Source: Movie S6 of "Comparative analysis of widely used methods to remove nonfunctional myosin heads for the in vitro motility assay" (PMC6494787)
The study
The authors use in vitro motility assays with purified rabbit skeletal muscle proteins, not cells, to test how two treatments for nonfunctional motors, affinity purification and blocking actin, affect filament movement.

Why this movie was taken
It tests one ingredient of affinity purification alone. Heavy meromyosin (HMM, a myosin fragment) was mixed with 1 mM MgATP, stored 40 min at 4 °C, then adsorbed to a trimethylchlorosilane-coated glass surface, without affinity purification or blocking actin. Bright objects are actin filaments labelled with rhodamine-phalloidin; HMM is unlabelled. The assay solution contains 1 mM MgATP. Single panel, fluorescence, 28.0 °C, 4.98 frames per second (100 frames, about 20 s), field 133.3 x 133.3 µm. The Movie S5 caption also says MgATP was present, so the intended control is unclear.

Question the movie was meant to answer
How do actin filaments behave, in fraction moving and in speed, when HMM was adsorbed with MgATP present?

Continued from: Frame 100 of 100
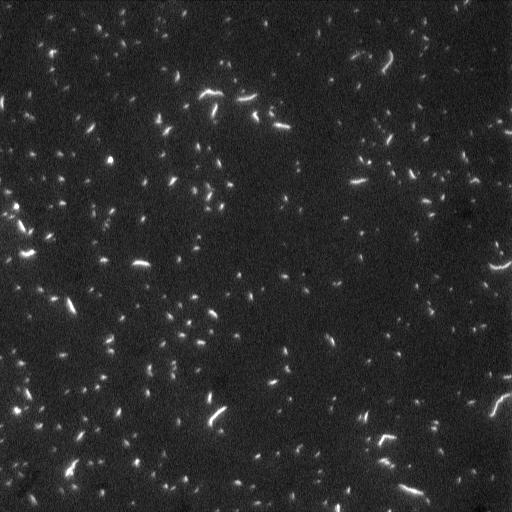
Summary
Surface-bound HMM heads slide actin filaments by repeated binding, stroke and ATP-driven release, with each filament's direction probably set by its own polarity. Throughout the movie most filaments glided, and steadily moving filaments longer than about 2.5 µm had a median speed of 5.2–5.6 µm/s in every interval; the shortest ones were slower, though they are harder to track. They travelled in different directions, including oppositely past each other (about 4.8 s), so flow did not carry them. The lack of slowing argues against ATP depletion or motor failure over 20 s. It does not exclude a uniform drag from scattered inactive heads.

Filaments steered by their leading tips, which turned while the body followed. Many gathered into knots as the rear ran into a stopped front, then reopened. One front was nearly stationary for over 2 s before its filament opened by about 10.5 s, and a short filament stalled for about 3 s (5–8 s) before sliding off. These cases fit hairpin turns or tethers that let go, not holds that never break. About 25–35 spots, most of them faint, kept their places for the whole movie.

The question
With ATP-exposed HMM, most filaments move, at about 5 µm/s. About one object in ten stayed in place for 5 s, and about 16% of one-second track segments advanced at less than 0.5 µm/s. Motility is therefore good without affinity purification or blocking actin, but nonfunctional heads are not shown to be absent. Published work with good HMM on the same kind of surface reports 70–100% motile filaments without either treatment, and notes that 1–10% rigor-like heads can stop sliding altogether [PMC11445438].

This movie alone cannot say that ATP exposure improved anything. Measured the same way, about half the objects were fixed in the untreated Movie S1 and about 5% in the affinity-purified Movie S2. In the Figure 7 pair, the movie without ATP (S7) and the one with it (S8) had similar fixed fractions, about 13% and 11%, at about 3.0 and 2.4 µm/s. Single movies that may differ in day or protein batch cannot settle the effect, but the S7–S8 pair gives no sign of a large benefit.

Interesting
First, knots form and release within about 0.4–3 s (frames 26–53, 75–95). A freely turning 6–7 µm filament should clear its bend in about 1.3 s, so the longest holds suggest a real but breakable grip at the tip. An ATP-insensitive head pulled off by its neighbours, or a sparse patch of motors, could do this. I am confident of the reversibility, not the cause. Varying HMM density and the number of inactive heads, and tracking both ends, would separate them.

Second, some spots stay fixed for about 20 s while neighbours glide close by. They could be actin on ATP-insensitive heads, or actin stuck directly to the silanized glass. Their persistence is clear; the cause is not. Affinity-purified HMM, blocking actin and HMM-free surfaces should change their number differently.

Third, severing is not needed to explain what I saw. Several apparent breaks were separate filaments that had met and parted again, and the number of filaments longer than 5 µm stayed near 25 per frame throughout. Filaments enter and leave across the field edges, so length distributions over minutes, with two-colour filaments, would be the proper test.

